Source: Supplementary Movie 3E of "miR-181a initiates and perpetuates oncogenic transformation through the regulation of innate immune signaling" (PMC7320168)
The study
The authors stably overexpress miR-181a in patient-derived fallopian tube cells, the cell type in which most high grade serous ovarian cancers are thought to begin, and test what this does to growth, nuclei, cell division and the genome.

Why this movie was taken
It is part of the live imaging of mitosis and cytokinesis. The cells are FT237 (immortalised with hTERT, TP53 knockdown and mutant CDK4 R24C) overexpressing miR-181a; no control cells are in this movie. Green is H2B-GFP, a histone fusion delivered by BacMam that labels chromatin, so cell outlines are not marked. There is a single panel with the GFP channel only; a merged version is a separate movie. Widefield inverted microscope, one image every 2 min; the printed clock (h:min:s) runs from 0 to about 5 h 50 min. Scale not stated.

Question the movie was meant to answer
How do the chromatin and nuclei of these cells behave over time, and if a cell enters division, how does the division proceed and what nuclei are there at the end?

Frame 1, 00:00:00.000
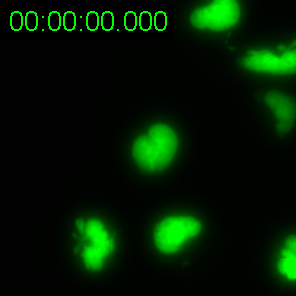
These are fallopian tube secretory cells whose brakes on proliferation have been weakened: hTERT maintains telomeres, CDK4 R24C escapes p16 inhibition and favours entry into S phase, and p53 knockdown blunts the arrest that normally follows DNA damage or a failed division. H2B-GFP sits in nucleosomes, so it reports chromatin; cell borders, spindle and nuclear envelope are unseen. In a normal division, chromosomes condense, align at a metaphase plate, separate into two equal sets and re-form one smooth nucleus per daughter. The movie asks whether cells carrying excess miR-181a manage this, although without control cells it cannot by itself assign a defect to the microRNA.

Most cells appear to be in interphase, but their nuclei are misshapen. The central nucleus has diffuse chromatin and a deep cleft, its lower neighbour bears a side lobe, and small chromatin bodies lie against the elongated nucleus near the top, possibly micronuclei or blebs. The lower-left cell differs: its chromatin is bright, clumped and ragged, with finger-like pieces projecting from both flanks. That would fit prometaphase, with chromosomes not yet gathered on a plate, but a severely lobulated interphase nucleus could look similar. Congression into a plate within the next tens of minutes would favour mitosis.

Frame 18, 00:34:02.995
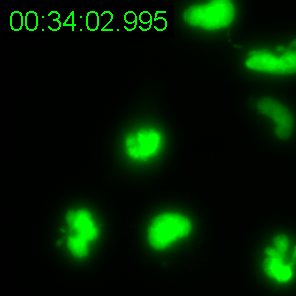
The central cell has entered mitosis. Its chromatin stays diffuse for about the first quarter hour while the nucleus begins to shrink. It turns granular near 22-24 min and by 28 min is a small, bright, jagged mass, now compact with a few gaps. This is the condensation expected when CDK1-cyclin B activates condensins. The abrupt loss of the smooth outline between 22 and 28 min suggests that the nuclear envelope broke down then, letting microtubules reach the kinetochores. The old cleft outlasts it as a notch on the same side of the condensed mass, still there at 34 min, so the chromosomes have not yet been redistributed by a spindle. With no clear plate, prometaphase fits best.

The lower-left cell kept its lobes and side fragments for 34 min without congressing, so my prometaphase reading is now less likely than a lobulated interphase nucleus with blebs or micronuclei, though a mitotic arrest is not excluded. The bottom-right nucleus is similarly lobed.

A thin H2B-positive thread runs from the top nucleus toward its elongated neighbour. It is probably a chromatin bridge left by an earlier faulty division, which this movie did not capture.

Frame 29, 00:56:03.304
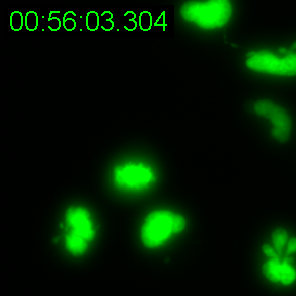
The central cell's chromosomes have congressed into a metaphase plate. The compact mass is still rounded with gaps at 38 min, flattens by 42-44 min and is a ragged bar from 48 min, which implies that a bipolar spindle, unseen here, is pulling kinetochores to its equator. The whole mass also shifts toward the two lower cells, mostly before 48 min, probably as the cell rounds up and its spindle repositions.

The plate is thick and jagged, and a tuft projecting from one face at 48-52 min is less distinct by 56 min. It may be chromosome arms or late-aligning chromosomes; tilt and glare could also thicken the plate. Anaphase has not begun some 28-34 min after the inferred envelope breakdown. The spindle checkpoint may still be active, but this duration alone is not clearly abnormal.

The lower-left nucleus still does not congress, further favouring lobulated interphase. The bottom-right nucleus spreads into clearer petal-like lobes, its lower-centre neighbour's side lobe becomes more distinct, and the chromatin thread persists.

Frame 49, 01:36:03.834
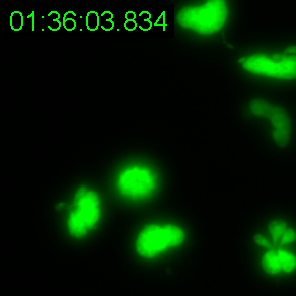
The central cell is held in mitosis: 68-74 min after the inferred envelope breakdown, its chromatin is still one condensed mass, with no separation into two sets. Many cultured human cells reach anaphase in about 20-60 min, so this is now a delay. The spindle checkpoint is probably still restraining APC/C-Cdc20, keeping securin and cyclin B from being destroyed, perhaps because some kinetochores lack stable attachment.

The bar opens into a rounded, granular disc between 56 and 70 min, then changes little. Its diameter roughly matches the former bar's length, so the spindle has probably tilted, showing the plate more nearly face-on. Chromosomes scattering off the plate could look similar, and one focal plane cannot separate the two.

The lower-left nucleus tilts and shifts toward the mitotic cell but keeps its fragments and never congresses. Its lower-centre neighbour's side lobe broadens into the main body, while the bottom-right petals stay connected to their base. These nuclei are being remodelled without dividing. The chromatin thread persists.

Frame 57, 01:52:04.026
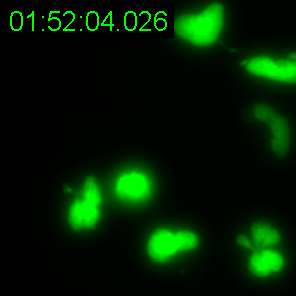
The central cell remains arrested before anaphase: some 84-90 min after the inferred envelope breakdown, its chromosomes are still one condensed mass, with neither two separating sets nor decondensation. It has therefore neither satisfied the checkpoint nor slipped out of mitosis. The mass becomes slightly smaller, smoother and flatter in outline, with a stronger halo. This probably reflects further tilting or a focus change, although some tightening of the chromosomes is possible. Unattached kinetochores remain a plausible cause of the delay, but H2B cannot show them.

The surrounding interphase nuclei keep deforming without dividing. In the bottom-right nucleus, two petals close into one broad lobe while the third stays separate on its narrow stalk; overlap and true merging look alike here. The lower-centre nucleus regains a distinct side lobe, so its earlier broadening was reversible. These two nuclei also move toward each other, suggesting that migration and cytoskeletal forces help reshape them. The lower-left nucleus lengthens at its upper end but keeps its fragment, and the chromatin thread persists.

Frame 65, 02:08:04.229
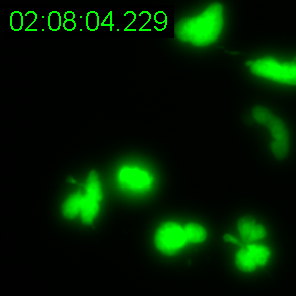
The central cell is still held before anaphase, about 100-106 min after the inferred envelope breakdown, with all its condensed chromatin in one mass. That mass narrows steadily across the interval while its length hardly changes, passing from a flattened disc at 1:52 to a short, oblique bar by 2:08, with proportions close to those of the plate seen before 1:00. The return to a bar makes lasting chromosome scatter a less likely cause of the earlier disc; the spindle has probably rotated slowly, bringing the plate back toward edge-on. Such rotation would fit a persisting spindle whose astral microtubules are pulled by cortical dynein, although neither is labelled. The plate remains thick, so misaligned chromosomes could still be hidden within it.

The lower-left nucleus opens a cleft between two broad lobes, mainly from 2:00, but they stay joined at the middle and the side fragment persists. This is reshaping rather than anaphase, since no plate preceded it. The lower-centre nucleus rounds up on either side of a tighter neck, while it and the petal-shaped nucleus keep approaching each other. The chromatin thread remains, though faint.

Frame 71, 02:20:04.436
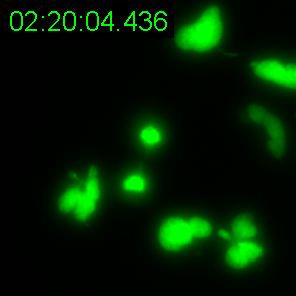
The central cell has released its block and entered anaphase, about 104-112 min after the inferred envelope breakdown. One rounded mass remains at 2:12, but by 2:14 two separate chromatin sets are present. Clean onset with continued condensation argues against slippage: APC/C-Cdc20 has probably destroyed securin and cyclin B, freeing separase to cut cohesin. The delay was therefore overcome, and the spindle is functionally bipolar.

The sets part fastest up to 2:16, then more slowly through 2:20, as expected when poleward pulling gives way to spindle and cell elongation. The upper set covers most of the distance while the lower stays near the former plate, so the dividing cell extends mainly on that side. The sets look similar in size, but H2B cannot show equal chromosome content. Faint tails face each other at 2:20; these could be trailing arms, a fine bridge or glare. H2B alone does not show the furrow, but the companion merged view of this field, which adds phase contrast, does: the rounded cell elongates and constricts at 2:16 and is pinched to a narrow stalk by 2:20. Furrowing therefore started promptly and went nearly to completion.

The neighbouring lobed nuclei and chromatin thread persist, without division.

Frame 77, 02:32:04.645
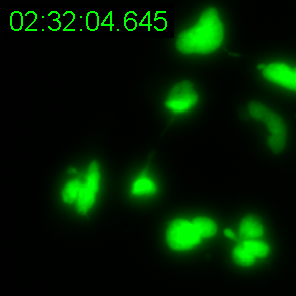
The dividing cell is exiting mitosis, but its two chromatin sets are probably still tethered by a chromatin bridge. The sets nearly double their separation in 12 min, mostly because the upper one travels away, and the faint facing tails lengthen into thin, aligned threads. This makes glare unlikely as their source. Both sets taper toward their threads at times, as expected if DNA is under tension. The unlit gap midway could be stretched chromatin too thin to see or a break, but the threads do not visibly recoil. Dicentric, entangled or incompletely replicated chromosomes could cause this.

The daughters reform nuclei unequally: from about 2:24-2:26 the upper set enlarges and dims on its far side, consistent with decondensation as CDK1 substrates are dephosphorylated, while its bridge-facing side stays dense. The lower set remains compact. In the companion phase-contrast view the two cell bodies crawl apart and the upper one respreads, yet a long thin intercellular canal still joins them along the line of the threads. Cytokinesis has furrowed but not reached abscission. In other cells, chromatin trapped in this canal delays abscission through Aurora B (PMC8699595).

The neighbouring nuclei stay lobed and undivided.

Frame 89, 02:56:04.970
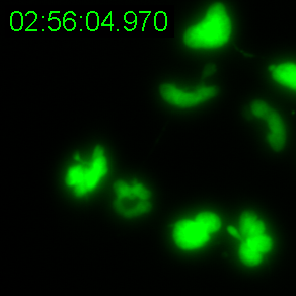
Both daughters are now rebuilding nuclei, but neither is smooth. The lower daughter begins opening at about 2:36, roughly 10 min after its sister, so its compactness was a lag in mitotic exit rather than a block. As its chromatin dims and spreads, it forms a ring around a persistent hole, and by 2:52-2:56 its bridge-facing side is lobed. The upper nucleus flattens into a crescent hollow on its far, poleward side, with a faint stalked lobe distinct from about 2:44. The envelope has probably closed around chromosomes curved about the spindle poles; in HeLa cells, chromosome sets that bend around abnormally persistent poles give misshapen nuclei (PMC12669695). Tilt could exaggerate these shapes.

The chromatin bridge is being stretched thinner rather than lost. Its brighter lower part shrinks to a stub, mainly from 2:44 to 2:52, but a very faint strand still spans the whole gap at 2:50-2:56, and the companion phase-contrast view shows an intact thin canal between the two cells along the same line. Once the signal is no longer saturated, the two nuclei carry H2B totals within about 10% of each other, so no gross imbalance is evident.

The older lobed nuclei shift and reshape without dividing.

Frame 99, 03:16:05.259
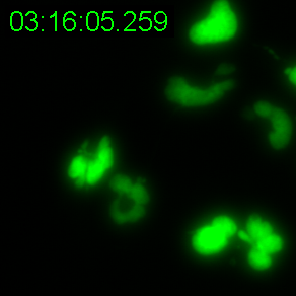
Both daughters are expanding their re-formed nuclei, but growth does not correct their shape. Their H2B signal spreads and dims as the upper crescent lengthens and thickens and the lower ring enlarges around its hole. That fits continued decondensation and nuclear import, probably within envelopes that closed around already distorted chromatin. The upper nucleus's faint stalked lobe broadens but does not rejoin the body; the lower nucleus keeps its lobed, bridge-facing side.

The strand between the daughters dims further but does not disappear: it can still be followed as an extremely faint, straight line across the gap at 3:04, 3:10 and 3:16. In the companion phase-contrast view the thin canal is also unbroken at 3:16, an hour after anaphase began. The daughters are therefore still joined and abscission has not happened.

The older thread near the top follows its elongated neighbour away, widening the visible gap to the top nucleus; it may be stretching or broken at that end.

The lower-left nucleus deepens its cleft without any plate, so reshaping still fits best, though its halves are now barely joined. The lower-centre nucleus moves toward the petal-shaped one, mainly after 3:06. In phase contrast no border is visible between them, so they may be two overlapping cells or two nuclei in one cell; neither divides.

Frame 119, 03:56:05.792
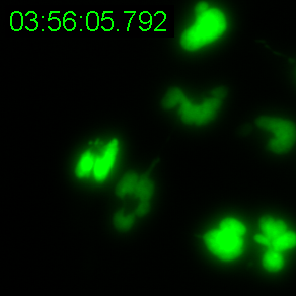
The daughters are still tethered, and they stop moving apart. A thicker thread grows out of the lower daughter's bridge-facing side, clear from about 3:30 and longest at 3:56, while the very faint strand beyond it still runs to the upper nucleus. The nucleus is probably being drawn out along the bridge. In the companion phase-contrast view, the thin canal lasts to about 3:28, then shortens and widens: by 3:36-3:42 the cell bodies meet through a broad neck where the stalk had been, although a pale border still separates them at 3:56. The canal is thus reopening instead of being cut. In other human cells, unresolved chromatin bridges can lead to this kind of furrow regression (PMC8699595).

Neither daughter nucleus rounds up. The lower ring thins and opens on one side, leaving a lobe hanging by a narrow connection. The upper crescent bends into a deeper V, bulging toward its sister, and its stalked lobe now overlaps the body, though fusion is not shown. Tension and cytoskeletal forces probably deform both.

The lower-centre nucleus draws into a point with a fine trailing thread from about 3:22, suggesting another old bridge or nuclear herniation. A dim body beside the right-hand nucleus begins to draw away from it by 3:56, as a micronucleus would. No other cell divides.

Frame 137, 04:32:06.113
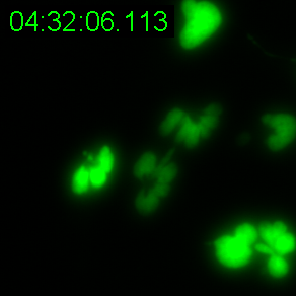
The two daughters are coming back together into one cell. The distance between their nuclei falls by roughly 40% in 36 min, with the upper moving steadily toward its sister and the lower approaching mostly from about 4:02 to 4:20. H2B alone could also fit two bridge-linked cells migrating together, but the companion phase-contrast view favours merging: a pale border between the two cell bodies is still present at 4:12, cannot be found by 4:22, and by 4:32 both nuclei lie within a single spindle-shaped outline. Cytokinesis has therefore probably failed late, about two hours after furrowing, by regression of the canal. The chromatin tether is the likely reason, although this movie does not test it.

The lower nucleus's thread stays straight, lengthens slightly and ends close to the upper nucleus; its very faint continuation toward the sister is visible until about 4:14.

Both nuclei become more lobed. The upper V folds into several lobes separated by clefts, and the lower ring stays open as a C, with its upper lobe set apart alongside the thread's base. Bridge tension and cytoskeletal forces probably contribute.

The lower-left nucleus gains a constriction in one half but keeps its fragments. The lower-centre nucleus lies almost against its petal-shaped neighbour, and no other cell divides.

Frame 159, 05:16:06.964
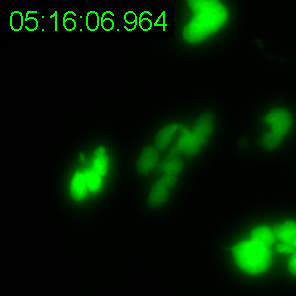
The two sister nuclei now sit together in what is probably one binucleate cell. The spacing between their centres falls by about a third, mostly before 4:54, then changes little. The companion phase-contrast view shows one continuous spindle-shaped outline around both, with no border between them, so failed cytokinesis explains the pairing better than overlapping neighbours do. Without a membrane marker a very thin border cannot be excluded. The cell would then hold the chromatin of both daughters. The thread shortens with the gap and spans the narrow space from the lower nucleus into the upper one's cleft, so the chromatin bridge appears to outlast the canal that held it. Nuclear fusion is not shown. The upper nucleus's lobes arch around a slit and the lower C narrows into a lobed chain, so both stay misshapen about three hours after anaphase.

The lower-centre nucleus carries its trailing thread along without lengthening it, weakening the idea of a taut, anchored bridge; a herniation or loose chromatin remnant fits better. The older thread near the top becomes kinked and patchy, probably slack or broken. The lower-left nucleus stays lobed, and no other cell divides.

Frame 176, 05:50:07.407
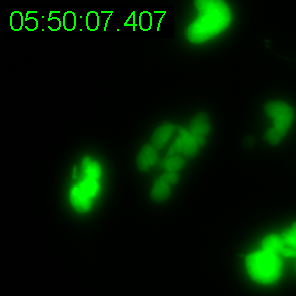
The division ends with two lobed sister nuclei side by side in one probable binucleate cell, rather than in two separate daughters. They have been almost stationary since 5:16, still clustered some 3.6 hours after anaphase onset, so the outcome is stable for the rest of the movie. The companion phase-contrast view still shows a single elongated outline around both and no canal or border, which makes two cells merely joined by a bridge unlikely. The lower nucleus's chain of lobes shortens slightly, and the slit in the upper nucleus narrows where the thread lay. The thread is now hard to separate from overlapping lobes, so neither its resolution nor nuclear fusion is shown. With p53 knocked down, such a cell may escape the arrest that often follows tetraploidization, but the movie ends too early to tell.

The lower-left nucleus turns and its cleft becomes indistinct, mainly by 5:44-5:50, while its fragment remains; this reversibility again favours interphase remodelling. The lower-centre nucleus travels with its petal-shaped neighbour and keeps its short thread, supporting a loose remnant or herniation. The faint body near the right-hand nucleus stays separate, so it is probably a micronucleus. Only one division was seen, and without controls in this movie its defects cannot be assigned to miR-181a.

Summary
Chromatin must condense, align, split and be re-enclosed in two nuclei, and the canal between the daughters must be cut, before a division is complete. One cell attempted this. It was delayed before anaphase, then failed at the last step. Its cleft nucleus condensed and probably lost its envelope between 0:22 and 0:28, and its chromosomes formed a plate by 0:42-0:48. The cell then stayed before anaphase, probably under spindle checkpoint restraint while the plate tilted and turned back, until two chromatin sets parted between 2:12 and 2:14, about 104-112 min after inferred envelope breakdown. Facing threads indicated a chromatin bridge by 2:32. Decondensation began at 2:24-2:26 in the upper daughter and about 2:36 in the lower, producing a crescent and a ring. The bridge thinned to a very faint strand but was not seen to break. From about 3:30 its lower end thickened, the daughters converged, mostly before 4:54, and they remained clustered to 5:50. The companion merged view supplies the cell outlines: a furrow at 2:16, a thin canal from 2:20 to about 3:28, a widening neck by 3:42, and one shared outline with no border from about 4:22. Neighbouring nuclei reshaped and moved without dividing; they carried lobes, small bodies or threads from the start or developed them during interphase.

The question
The movie, read with its companion, largely answers. Most nuclei stay in interphase, lobed and changeable. The one dividing cell condenses and aligns its chromosomes (0:34-0:56), is delayed (1:36-2:08), separates two sets of similar size (2:14-2:20), and stretches a probable bridge (2:32-3:56). It furrows nearly to completion, but the canal reopens (3:30-4:22), leaving two multilobed nuclei in what is probably one binucleate cell. The H2B channel alone could not show this, and without a membrane marker a very thin border is not excluded. The sister nuclei carry H2B totals within about 10% of each other, which rules out a gross imbalance but not loss or gain of a few chromosomes. One division cannot show how common these defects are or whether miR-181a causes them. A single control division in the same study (Movie 1A, a nuclear GFP) went from dispersal of the nuclear reporter to cell elongation in about 34 min and ended with compact nuclei in two separate cell bodies; it is suggestive only.

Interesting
First, the daughters were pinched down to a thin canal for over an hour and then merged along the strand that joined them. Elsewhere, unresolved chromatin bridges can end in furrow regression and tetraploidy (PMC8699595). Confidence is high that the canal reopened, good for the binucleate outcome and the bridge, and low that the bridge caused the failure. Membrane and midbody markers, with BAF or RPA on the strand and severing of the bridge by laser, would test this.

Second, the daughter nuclei were ring- or crescent-shaped soon after mitosis and later became lobed, so the older petal-shaped nuclei may record earlier faulty divisions. The new shapes are clear; the inference about neighbours is tentative, because the mother nucleus was already cleft. Lineage tracking with lamin B1 and nuclear envelope reporters, in control and miR-181a cells, would test it.

Third, interphase nuclei opened and closed clefts within tens of minutes, suggesting a soft lamina or strong cytoskeletal forces. The reshaping is fairly certain, although rotation contributes; the cause is a guess. Lamin staining, micropipette stiffness measurements, confocal stacks and actomyosin inhibition could separate these explanations.

